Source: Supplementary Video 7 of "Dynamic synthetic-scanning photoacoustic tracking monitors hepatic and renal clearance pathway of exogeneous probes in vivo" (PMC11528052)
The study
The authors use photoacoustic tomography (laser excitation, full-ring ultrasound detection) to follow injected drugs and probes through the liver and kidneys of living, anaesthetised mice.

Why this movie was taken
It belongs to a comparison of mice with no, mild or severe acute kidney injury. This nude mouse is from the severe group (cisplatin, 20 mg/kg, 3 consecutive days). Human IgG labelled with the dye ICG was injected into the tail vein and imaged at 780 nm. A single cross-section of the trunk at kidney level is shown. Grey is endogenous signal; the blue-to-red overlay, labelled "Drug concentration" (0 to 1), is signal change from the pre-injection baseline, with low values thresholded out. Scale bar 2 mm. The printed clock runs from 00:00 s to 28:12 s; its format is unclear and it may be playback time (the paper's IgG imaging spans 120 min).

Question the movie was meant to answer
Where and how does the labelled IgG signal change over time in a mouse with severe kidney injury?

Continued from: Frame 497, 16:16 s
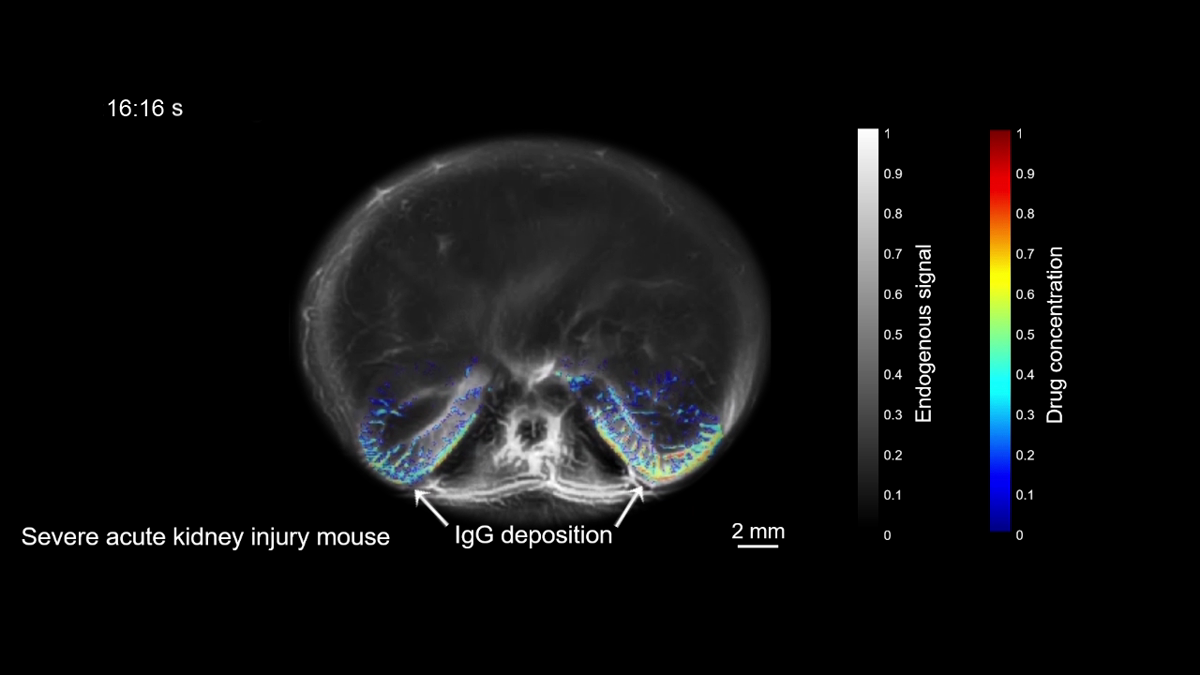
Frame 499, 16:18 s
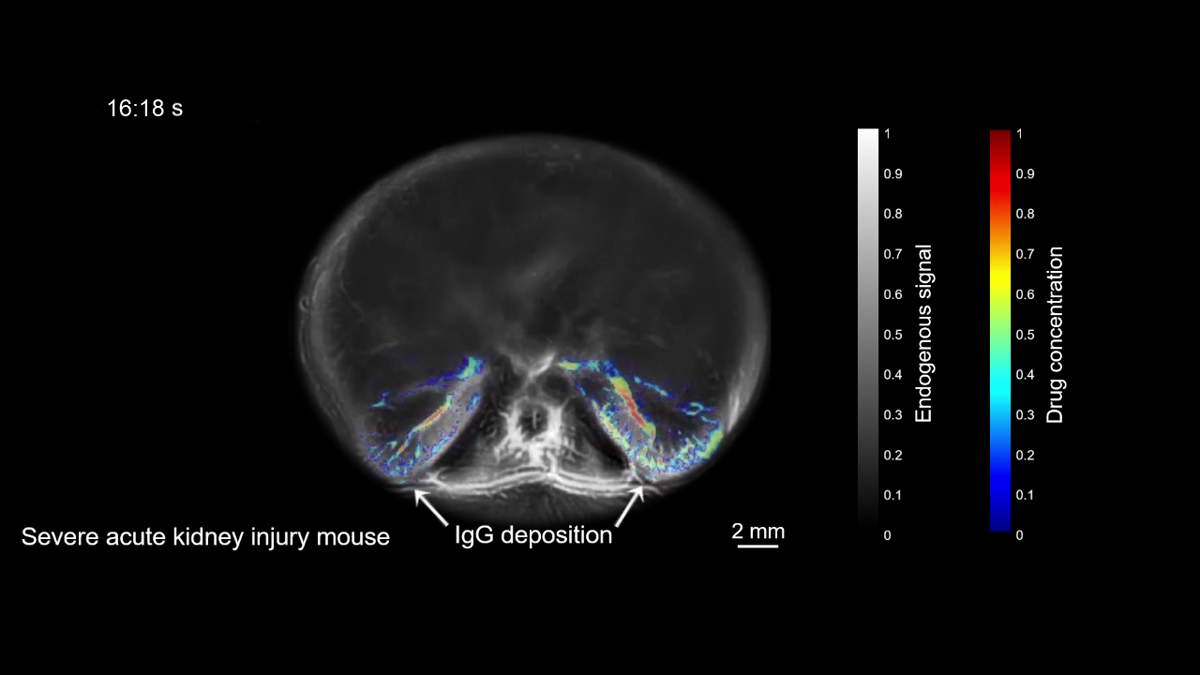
Both kidneys have been carried ventrally within two video frames, probably by a breath, while their label load most likely stayed the same. The spine and back move the same way by about 0.4 mm, so the dorsal trunk shifts as a unit. As the fine abdominal vessels blur out, the thin outer line along the spine-facing cortex (about 0.6-0.7) largely disappears in one kidney and breaks up in the other. Inner-border lines near 0.8-0.9 and stronger hilar patches replace it. This is roughly the reverse of the swap at 12:28, and it is far too fast for label to cross the cortex through tubules or interstitium.

The scattered specks inside the stronger kidney also vanish, which further weakens any case for medullary entry. The sharp spine-facing edge of the rim at rest is therefore probably partly displacement, and the rim is an imperfect measure of retained label.

The safest evidence for retained label is what survives both positions: patchy dorsal and lateral cortex, mostly about 0.3-0.6 and clearer in one kidney. Whether that label lies in tubule cells, interstitium or vessels remains unresolved.

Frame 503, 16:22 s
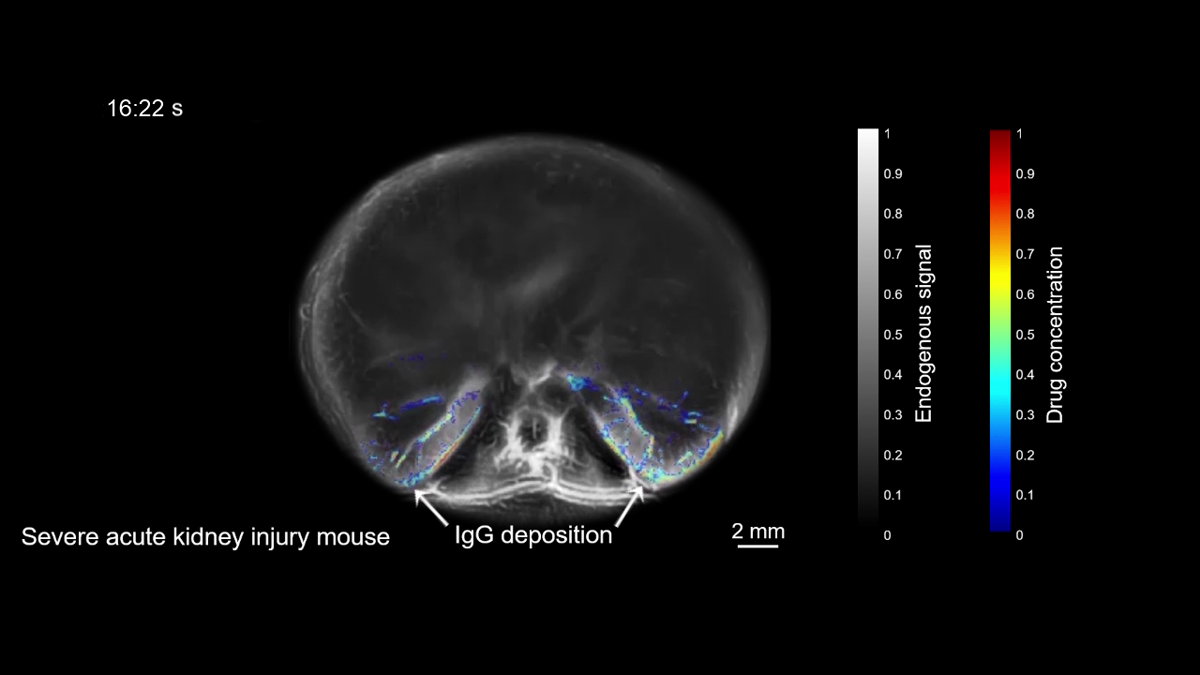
Both kidneys have shifted dorsally again within four video frames, probably as the breath reverses, and their label load most likely did not change. This repeats the 12:28 swap. The inner-border lines fall from about 0.8-0.9 to roughly 0.4-0.6, hilar tracing shrinks, and a thin line reappears along the spine-facing outer border, reaching about 0.7-0.8 in the weaker kidney. The vertebra returns with them by about 0.5 mm, almost exactly to rest, but the weaker kidney's outer border ends about 0.3 mm beyond its resting place, which could light that edge.

Thin lines now edge both faces of the spine-facing cortex while most tissue between them is below threshold. Label spread through tubule cells or interstitium should fill that cortex, so the outline suggests a slightly different kidney position, level or cortical thickness than at baseline, though label confined to border vessels could look similar.

The weaker kidney's dorsal-lateral signal has thinned too, so the firmest retention is in the dorsal and lateral cortex of the stronger kidney, still about 0.3-0.6.

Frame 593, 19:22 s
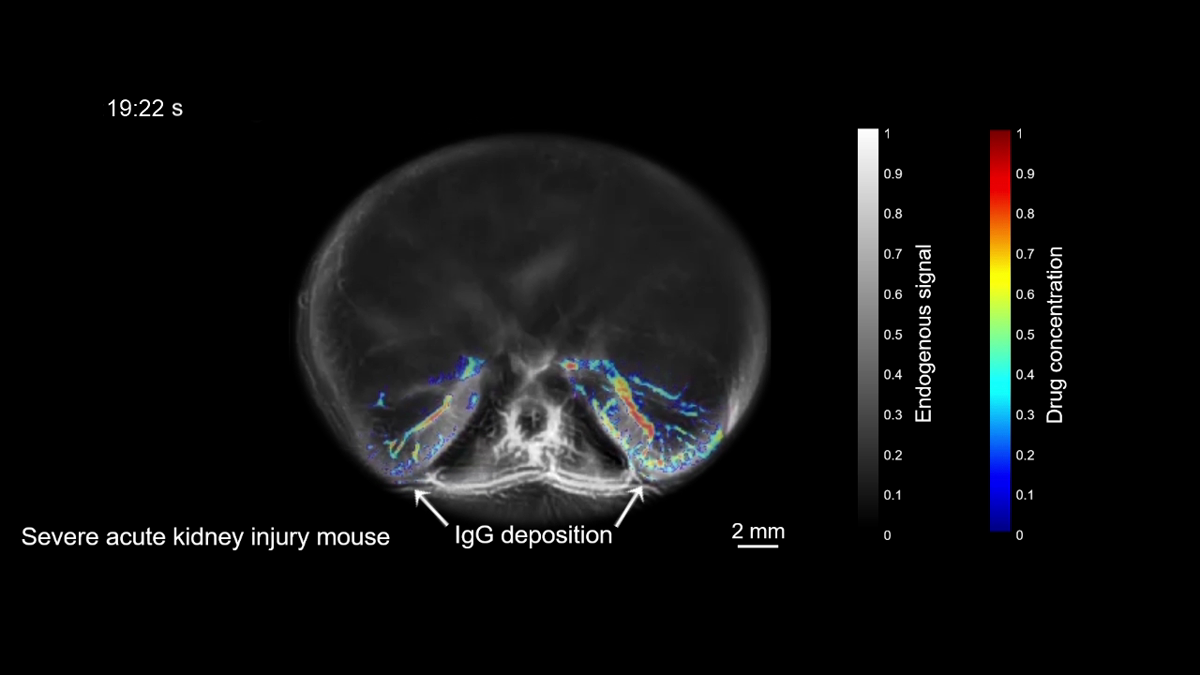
The stronger kidney keeps its cortical label through this interval, while the weaker kidney keeps thinning slowly. Between breaths, the stronger kidney's fullest rim stays about 51-56% above threshold, with its dorsal and lateral rim near 0.5-0.8. By 19:06 more of its spine-facing cortex carries streaks and specks at about 0.2-0.4, and the specks deeper in the kidney and toward the hilum increase too. The flank beside it is also brighter by then, so a small rise in local signal near threshold could explain the apparent gain. The weaker kidney slips from about 31% to 28%, too small a step to interpret alone, but it continues an earlier decline.

Probable breaths interrupt this around 17:28-18:06 and again at 19:22, when inner-border lines near 0.9 and hilar tracing return. They come and go with posture, so neither is a burst of medullary transport. Short radial streaks nevertheless remain in the stronger kidney's dorsal and lateral cortex at 19:22. Their survival in both positions favours label held along real cortical structures, either radial vessels and adjacent interstitium or tubules.

My 16:22 argument from empty spine-facing cortex was too broad: in the stronger kidney that tissue is partly filled at other positions.

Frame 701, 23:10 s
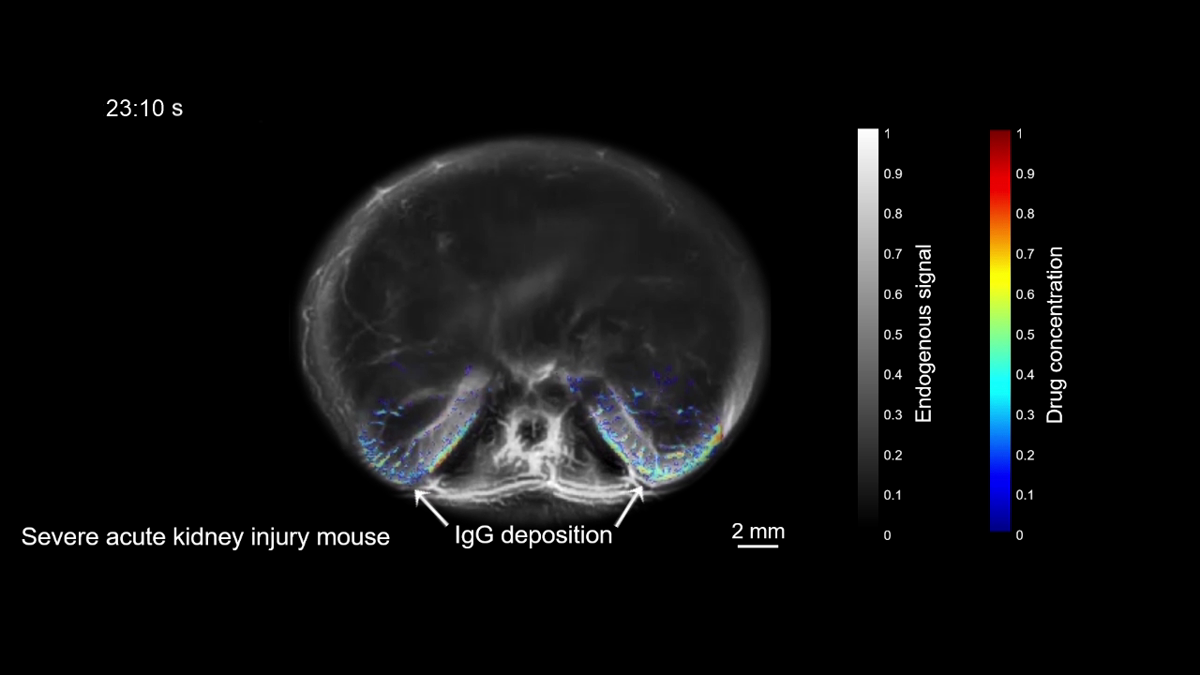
The stronger kidney has reached a plateau in cortical label, while the weaker one continues a slow decline. Between breaths, the stronger kidney's fullest rim stays about 51-56% above threshold; the weaker kidney's falls from about 28% before 19:22 to 23% and then 17% by 21:26-22:22.

Faster swings sit on top of this. The stronger kidney's dorsal and lateral cortex moves from about 0.5-0.7 to a fuller 0.6-0.8 at 20:28 and 22:04, then eases back by 23:10. Vertebra, abdomen and flank tend to brighten and dim with these swings, so changing overall signal is likelier than separate uptake and drainage. The gain I suggested up to 19:06 is therefore not supported.

The weaker kidney's sharp thinning at 21:16 coincides with a probable breath (about 21:10-21:18), and another follows near 22:24-23:00. Its partial refilling by 22:04 is a return of posture and overall signal, so that dip is not clearance.

The evenly spaced streaks across the stronger kidney's spine-facing cortex keep returning, favouring label held along real radial structures. Continued supply from long-lived plasma IgG, trapping in the interstitium, or slow turnover in injured tubule cells could each maintain its plateau. The hilum shows no sustained rise to suggest label draining into the renal pelvis, although dilute urine could stay below threshold.

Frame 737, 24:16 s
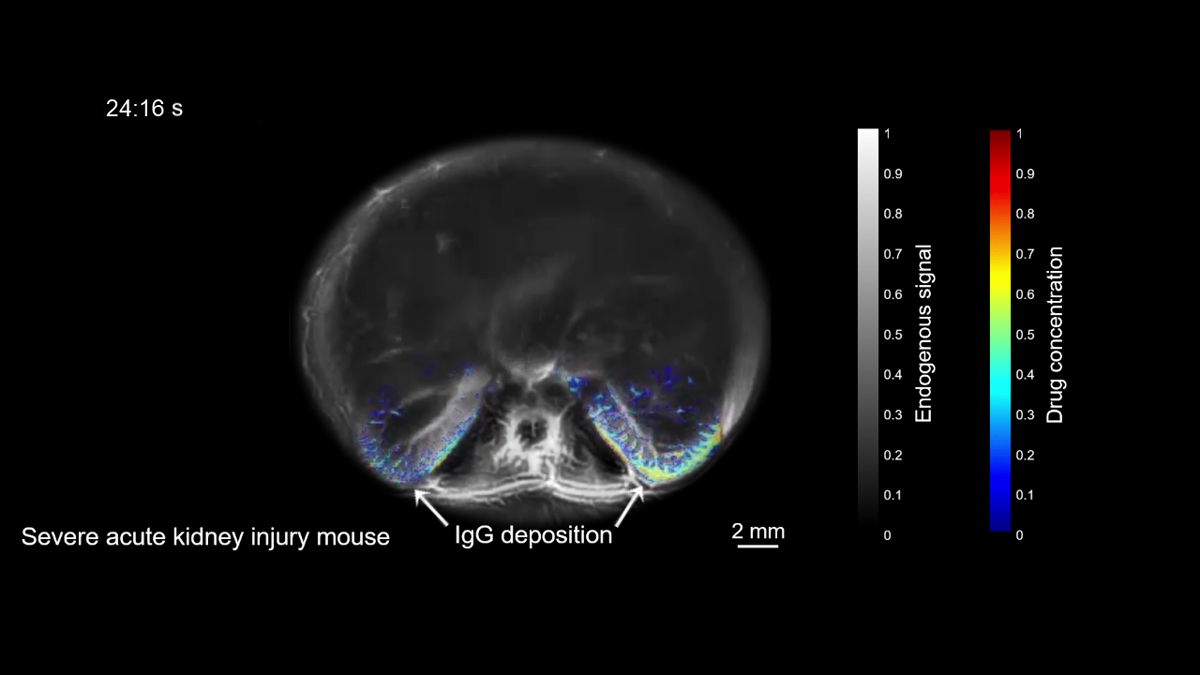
The stronger kidney still holds its cortical label, while the weaker kidney stays sparse, with no further clear change in either. In the weaker kidney, the lateral rim, inward streaks and deep specks thin together at 23:16, 23:28 and 24:10 and refill together in between, while its borders barely move. Such rapid joint reversals cannot be uptake and drainage. The vertebra and abdomen dim at 23:28 and 24:10 and brighten when the label refills at 24:00, so they most likely reflect a small change in overall signal, perhaps from blood volume or laser energy, pushing weak label across threshold.

By 24:16 the dorsal cortex of the stronger kidney forms a more continuous band near 0.5-0.6, and coarse streaks in the weaker kidney become finer stippling. Label spreading among tubules or through interstitium would look like this. However, vertebra, muscle, abdomen and flank all brighten in the same step, so a rise in overall signal is more likely, perhaps with a slight change of kidney level as the fine abdominal vessels fade. The hilum still shows no strong build-up that would suggest drainage into the renal pelvis.

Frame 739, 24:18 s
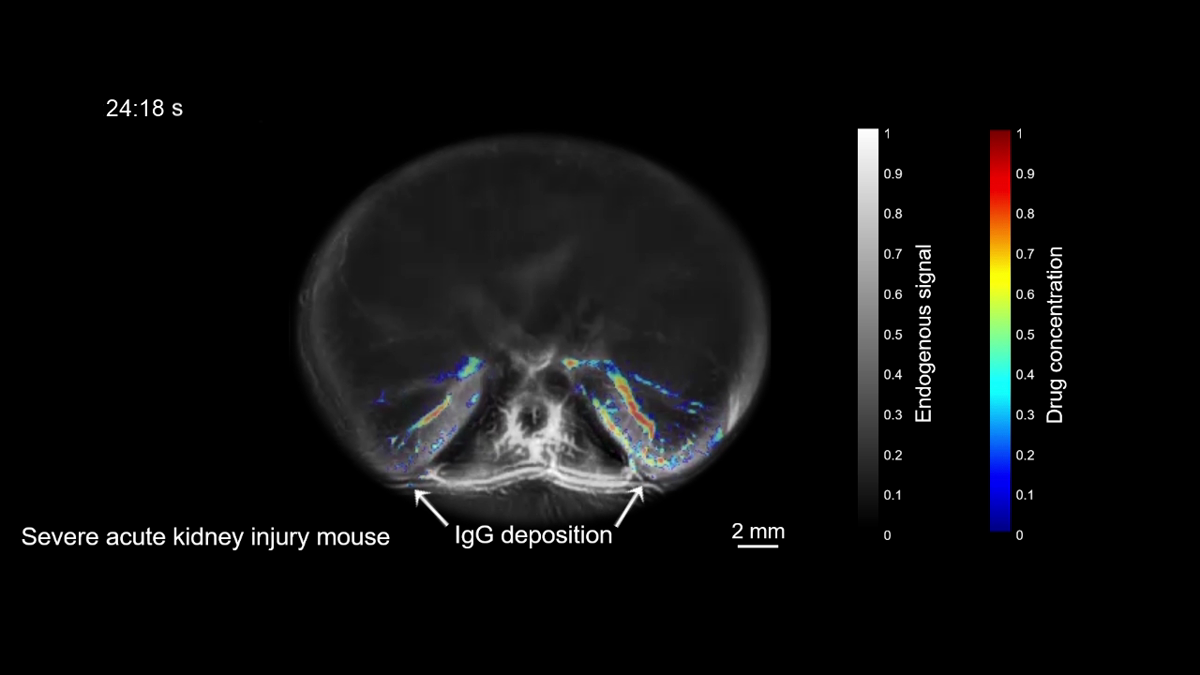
Both kidneys have probably changed position and shape in this section with a breath, while their actual label load stayed much the same. Within two video frames the abdominal detail and trunk outline change, and the spine and back move ventrally by about 0.6 mm together with the kidneys. Inner-border lines reappear near 0.8-0.9 and hilar tracing strengthens, but the weaker kidney's lateral and dorsal rim falls to scattered specks. Blood flow could move plasma label this fast, but it would not explain why the anatomy changes with it.

The stronger kidney carries lines on both faces of its spine-facing cortex, with little signal between them. A cross-section where the cortex is broader than at baseline would light both edges, so the simple swap between faces I described at 12:28 does not cover every breath.

The stronger kidney's dorsal cortex remains labelled but breaks into patches, mostly near 0.3-0.6. The continuous band at 24:16 therefore does not show label spreading; retention there survives, while its pattern within the cortex remains uncertain.

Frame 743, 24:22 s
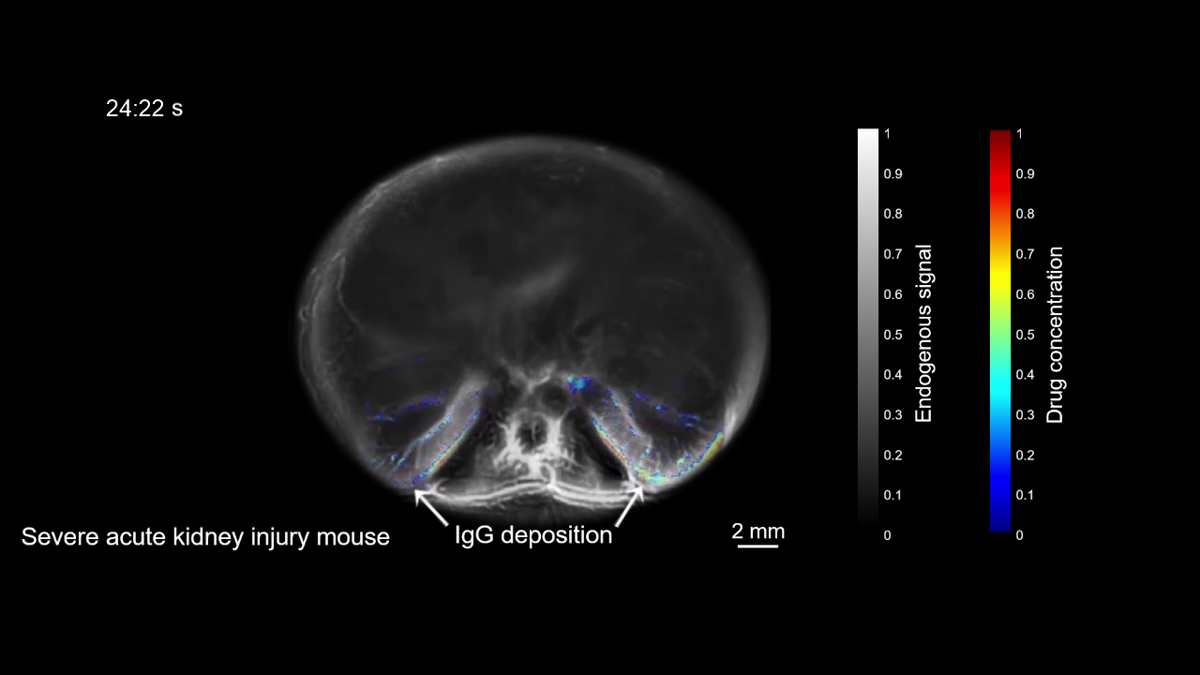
Both kidneys have shifted dorsally within four video frames, probably as the breath reverses, and their label load most likely did not change. The inner-border lines collapse from about 0.8-0.9 to mostly 0.2-0.4, one hilar patch vanishes and the other weakens, while thin lines reaching about 0.7-0.8 appear along the spine-facing outer border of both kidneys. The vertebra and back move about 0.8 mm with them, so most of this is the dorsal trunk shifting as a unit. Compared with rest, though, the kidneys' outer borders lie 0.3-0.45 mm further back and the spine only about 0.2 mm, so the kidneys overshoot slightly.

This closely repeats the 16:22 pattern, including the nearly empty tissue between the two borders, and argues against progressive leakage under the capsule. Compared with 16:22, the weaker kidney carries clearly less overlay in this similar position, in keeping with its slow decline.

The stronger kidney's dorsal and lateral cortex stays labelled at about 0.3-0.7, but the signal now hugs its outermost edge. Retention there is likely, but displacement probably adds to this rim as well.

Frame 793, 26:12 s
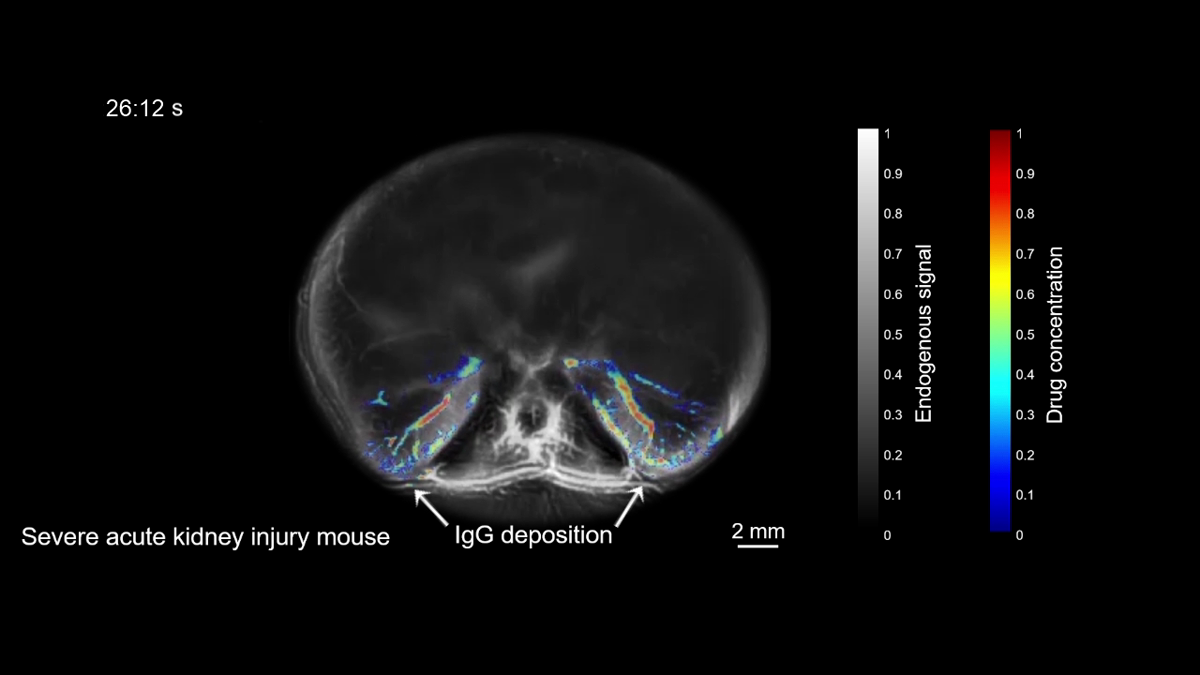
The stronger kidney still holds its cortical label and the weaker one stays sparse, and another probable breath has just changed how that label appears. From 25:00 to 26:04, with the fine abdominal vessels in view, about 55% of the stronger kidney's fullest rim stays above threshold against about 22% in the weaker. The stronger kidney's dorsal and lateral cortex and its deeper specks thin together at 25:18 and refill by 26:04 while its borders scarcely move, so a small change in overall signal is likelier than label draining and returning.

By 26:04 the dorsal cortex forms a broad, nearly continuous band near 0.4-0.6. It resembles the band at 24:16, and again the vertebra and back muscle are brighter than at 25:28, so weak label crossing threshold may suffice.

At 26:12 the abdominal anatomy changes again, inner-border lines reach about 0.8-0.9 in both kidneys and hilar tracing returns, which still argues for displacement over medullary transport. Dorsal and lateral patches persist in both kidneys, supporting some retention, but whether tubules, interstitium or vessels hold the label remains open.

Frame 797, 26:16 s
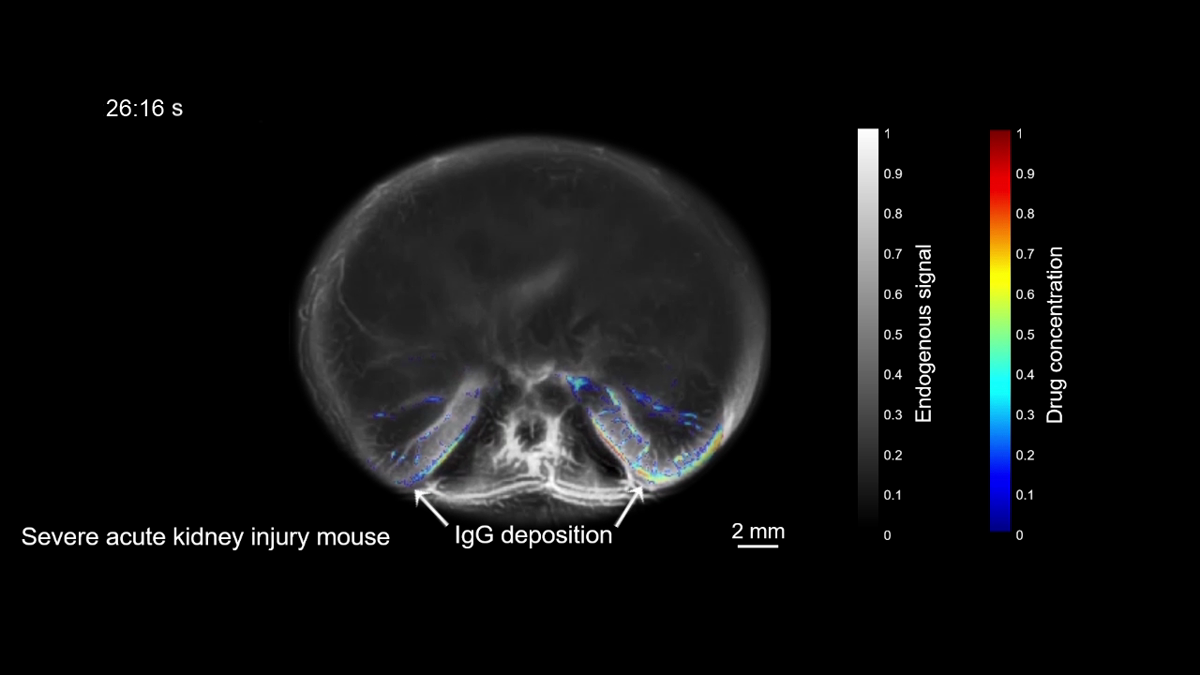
Both kidneys have moved toward the back within four video frames, probably as the breath reverses, and their label load most likely did not change. They travel about 0.6-0.8 mm, and the vertebra and back skin go with them by about 0.7 mm. Inner-border lines fall from about 0.8-0.9 to mostly 0.1-0.4, and thin lines rise along the spine-facing outer border, to about 0.8 in the stronger kidney and 0.5 in the weaker. The weaker kidney's hilar patch vanishes. This is the 24:22 swap again, so it shows neither medullary drainage nor leakage under the capsule.

The stronger kidney's spine-facing cortex differs from 24:22: a faint network at about 0.1-0.3 now crosses between its borders. Label along small vessels or tubules could do this, but so could slight misalignment of cortical texture.

Its dorsal and lateral rim holds near 0.4-0.7, while the weaker kidney's thins to specks, so the case for retention is much stronger in one kidney than in the other.

